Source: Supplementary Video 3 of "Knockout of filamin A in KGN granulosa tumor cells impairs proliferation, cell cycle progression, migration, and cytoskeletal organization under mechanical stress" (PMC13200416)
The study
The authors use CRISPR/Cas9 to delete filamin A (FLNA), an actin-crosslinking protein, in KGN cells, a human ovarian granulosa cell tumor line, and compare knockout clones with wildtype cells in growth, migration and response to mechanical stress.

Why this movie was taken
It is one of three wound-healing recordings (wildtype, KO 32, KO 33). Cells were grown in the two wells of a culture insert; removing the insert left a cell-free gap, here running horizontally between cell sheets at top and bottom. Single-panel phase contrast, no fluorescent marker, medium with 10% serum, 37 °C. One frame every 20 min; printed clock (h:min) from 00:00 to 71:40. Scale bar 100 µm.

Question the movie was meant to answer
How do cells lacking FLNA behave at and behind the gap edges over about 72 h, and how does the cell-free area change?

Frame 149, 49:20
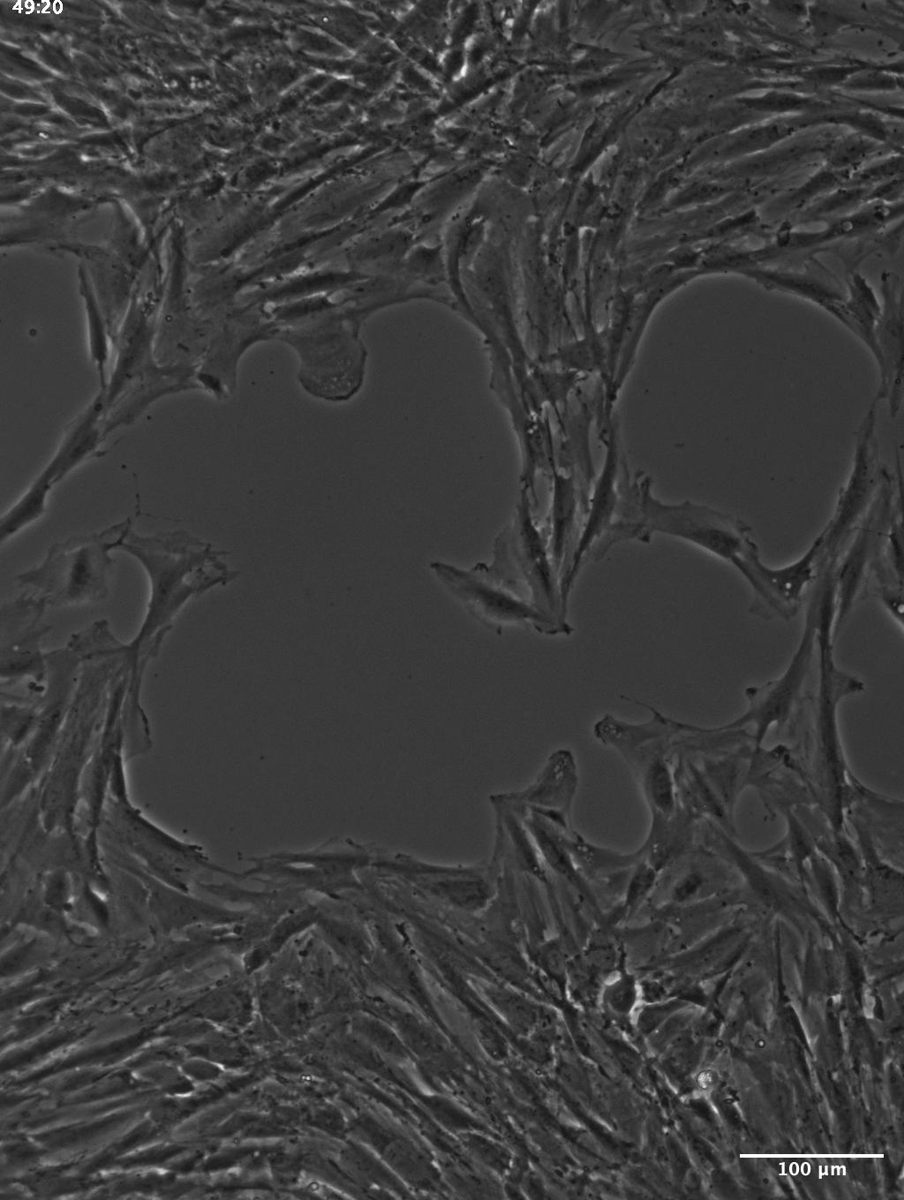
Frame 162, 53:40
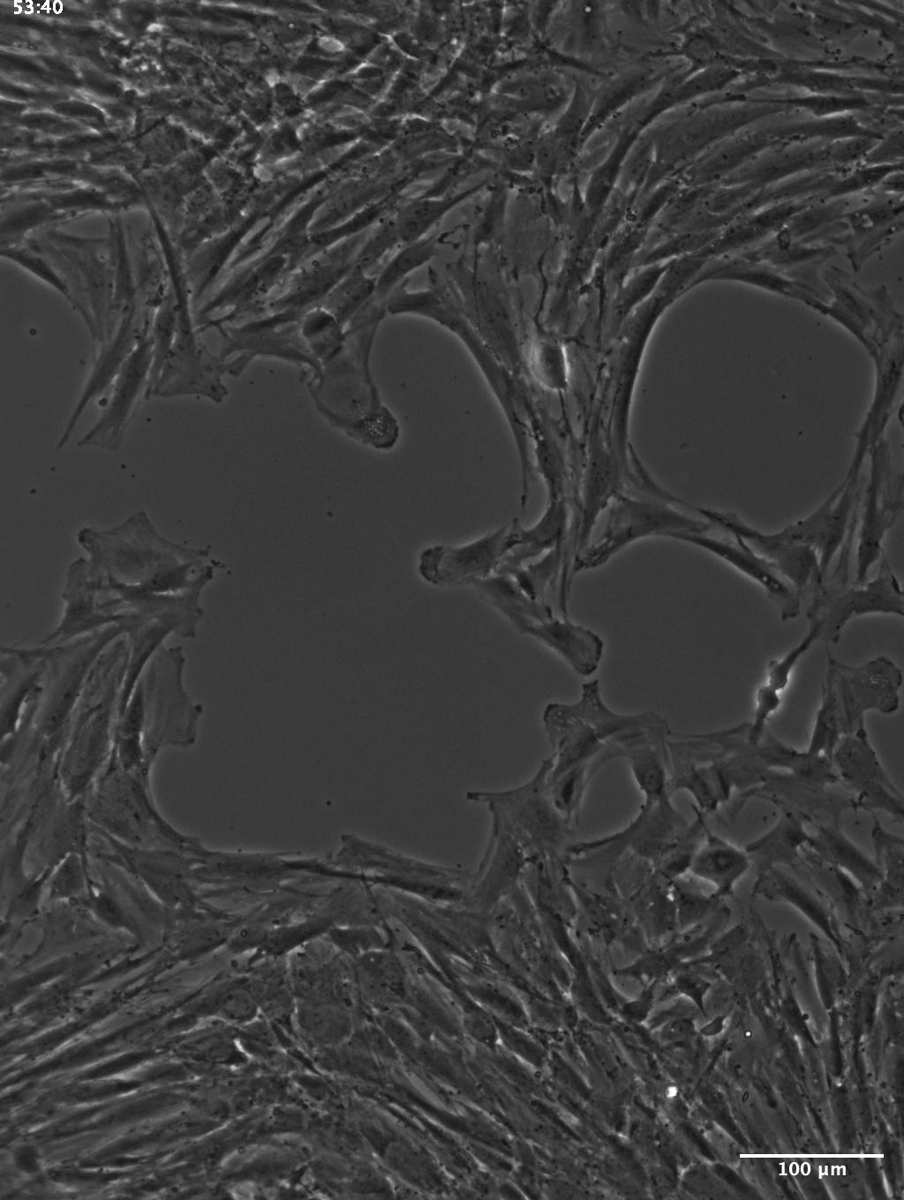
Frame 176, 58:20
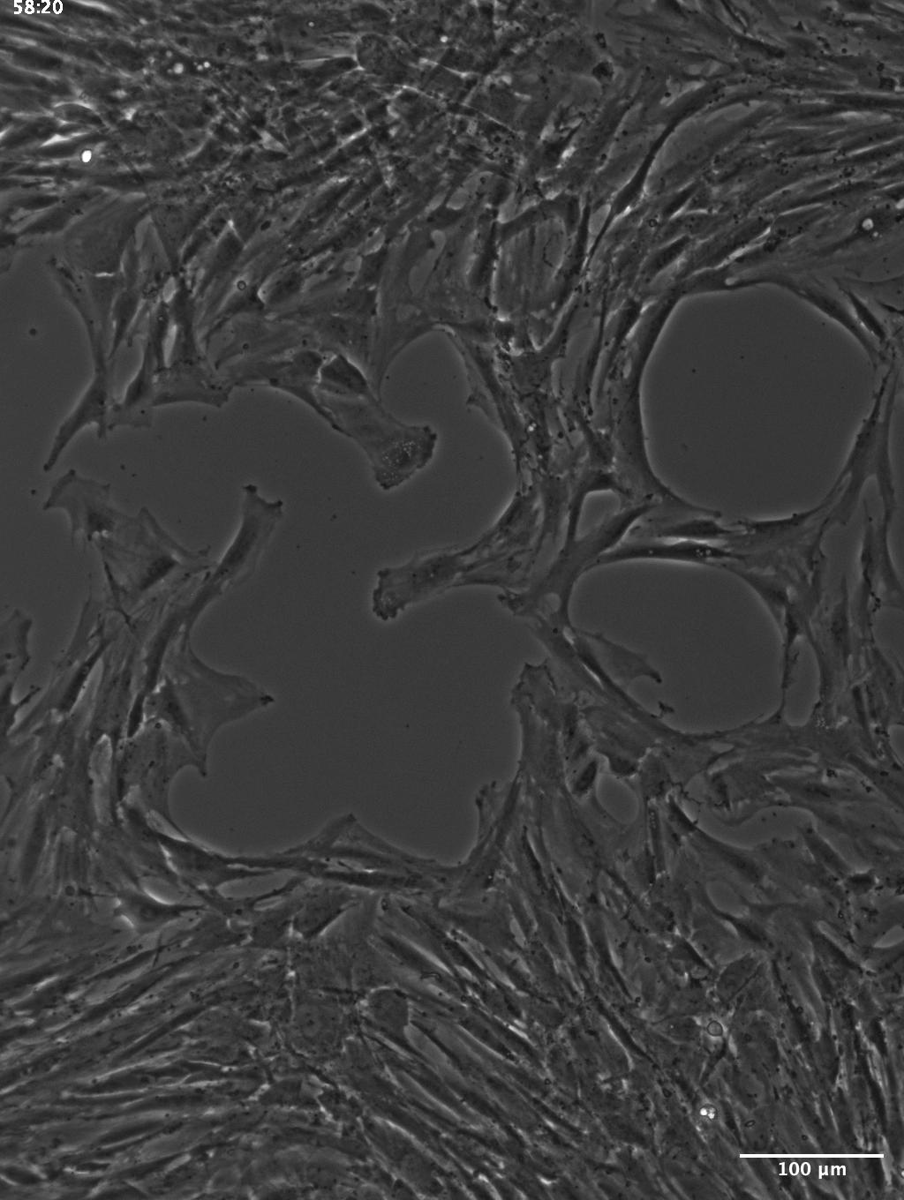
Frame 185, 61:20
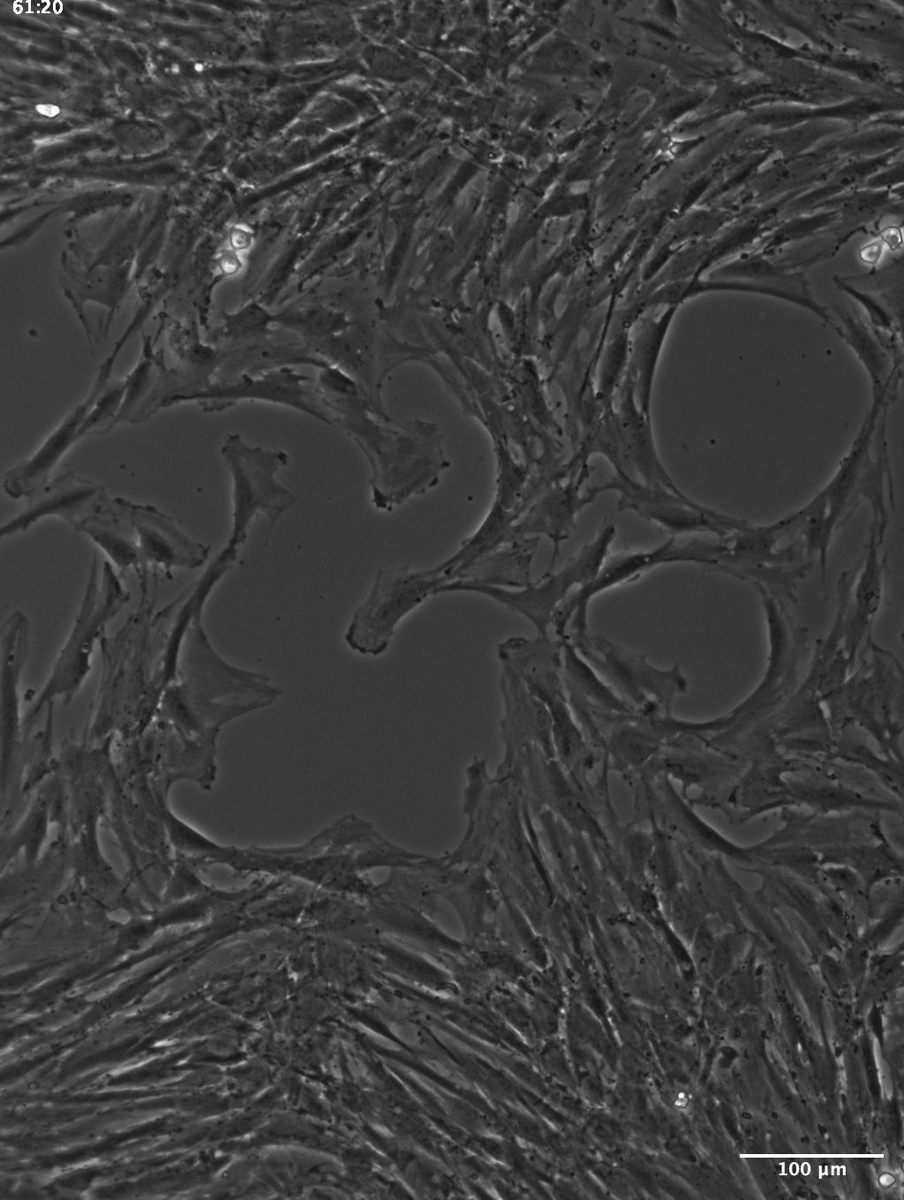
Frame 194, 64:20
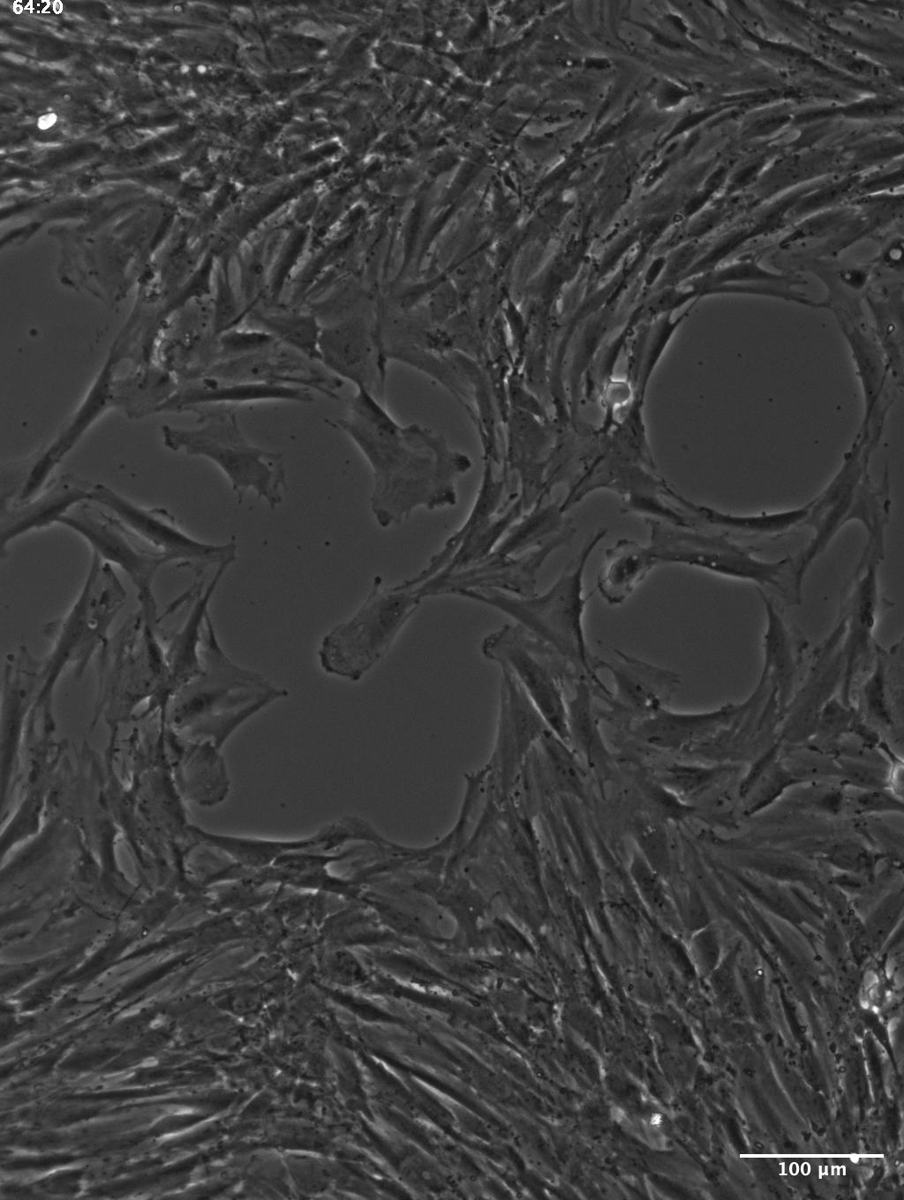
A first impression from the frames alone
A large hole rounds up to a near circle yet almost stops closing. Once sealed off at about 49:20, the opening becomes rounder and its rim cells lie stretched along the margin with no obvious lamellipodia. It shrinks only slightly over the next 22 h, by about 15% between 58:20 and 71:40. A small hole in the lower edge closes within hours in the same field. Rounding suggests tension along the rim, but tension alone should help constrict the hole. Inference: outward pull from the surrounding sheet may balance it, or edge-parallel cells may be unable to start crawling. The wildtype field's last openings of similar total area, with protruding rim cells, filled in about 5 h.

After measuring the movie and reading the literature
A round hole that nearly stops closing
In one recording of tumor cells lacking filamin A, one sealed round hole about 0.15 mm across, rimmed by cells stretched along its edge, slows almost to a stop in the last ten hours; the cause was not tested, and a single hole cannot show that the gene loss is responsible.

The cause of this stall is untested: there is no actin or myosin stain, no force map, no rim cut and no matched wildtype hole. What is seen is one hole in one field.

In this filamin A knockout wound (KO 33), a finger and a bridge were joined at about 49 h by a cell lying across the opening, sealing off a pocket of about 24,600 µm². The pocket lost about a third of its area over 22 h, mostly early. Edge speed fell from about 2 µm/h to 0.7-0.9, then to 0.1 between 61.7 and 67.7 h. The first reader's figure for the last 13 h holds (13% against about 15%), but the near-stall lasts about 10 h, not 22. The outline rounded until about 60 h and then became slightly polygonal. Rim cells lie along the margin; small protrusions come and go.

Other holes give a mixed picture. Of four enclosed knockout holes followed, only this one stalled for long; the one below it lost 47% in 9 h and then held level for about 4 h, a KO 32 pocket closed, and a KO 32 oval was slow for the 3 h it was tracked. Loss of free area in the whole KO 33 field also slowed two- to threefold after 60 h, so part of the stall is not local. A wildtype opening of 16,900 µm² filled in 7 h, but it was irregular with cells protruding into it, so it is no match.

My best guess, at 55%, is that edge-parallel cells on a smooth concave rim offer no leader and that rim tension does not suffice. Support is indirect: curvature controls edge speed in epithelial gaps, and contractility slows gap closure in flat fibroblast cultures. A rim strand in the lower hole detached and shortened, hinting at tension, though the widening was confounded by a merge. Against it, smooth-edged holes did shrink, and median tissue velocity behind the rim was zero.

The nearest paper finds that cable contraction fails above about 150 µm over non-adhesive circles. The size is similar, but the direction is not: this hole moved fastest at about 177 µm and stalled at about 149 µm, so that threshold does not explain it.

The source paper prints this hole in Fig. 5A at 60 h; the passages I read do not describe it. What remains new is one measured example. Matched circular gaps of 100-250 µm in wildtype and knockout cells, with rim cutting, would decide.

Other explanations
1. General slowness of knockout cells plus late slowing of the whole field (about 20% as the full cause; surely contributes). For: paper reports 53-57% lower speed; free-area loss fell two- to threefold after 60 h and other holes were slow at 63-67 h. Against: the round hole's edge speed fell further, about sevenfold or more from 0.7-0.9 to 0.1 µm/h, and the central gap had lost more area by 70 h (partly by splitting).
2. A specific FLNA effect on rim contractility or cell turning (about 10%). For: seen only in a knockout field; a partly smooth wildtype opening closed fast; MYH9 and ACTN1/4 are among more abundant proteins in knockouts. Against: n = 1, no matched wildtype hole, no clear repeat in KO 32, broad lamellipodia reported in knockouts.
3. Local substrate fault inside the hole (about 10%). For: the central area was never occupied after sealing. Against: the rim moved inward up to 20-30 µm in some sectors. Untested.
4. Segmentation, focus or drift artefact (<2%): the hole and its persistence are plain by eye and the same method detects closing holes. The remainder is unassigned.

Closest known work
Nearest: PMC4309897 (passages opened). HaCaT sheets around non-adhesive circles: 100 µm gaps close, 150 µm mostly advance only partly (about 20% close), 200 µm barely advance. Same: round gap of similar size, partial advance then stop. Differs: epithelial cells, non-adhesive gap, failure increases with size, no FLNA loss.
PMC4510701 (passages opened): MDCK gaps; curvature sets edge speed; cable pulls forward or backward by geometry. Those gaps close.
PMC4799373 (passages opened): 3T3 fibroblasts; Rho activation slows and contractility inhibition speeds 2D gap closure; tangential migration along the rim in 3D gaps. No stalled 2D hole in the passages read.
PMC12527913 (abstract only): crawling at convex, purse-string-like movement at concave edges.
Left as new: one measured near-stall of a round hole on an adhesive dish in FLNA-null, spindle-shaped tumor cells. No search hit covered that.

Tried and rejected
A genotype claim (no matched wildtype hole). The reader's small lower-edge hole as control: isolated only briefly (2,328 µm² at 51.7 h), then the seed jumped, so its closure time was not measured. Upper-left opening as a second slow example: about 8,600 µm² at 46.7 h and 7,200 at 70 h when separable, but it touches the image edge and joined the large gap at times; a lead, not counted. The 150 µm threshold as an explanation: dropped, wrong direction. Rim-break area rise as proof of recoil: dropped, confounded by a merge. Seeds merged with the main gap discarded. Checks gave no output and were rerun as 11 and 12. Random-motility movies too sparse.

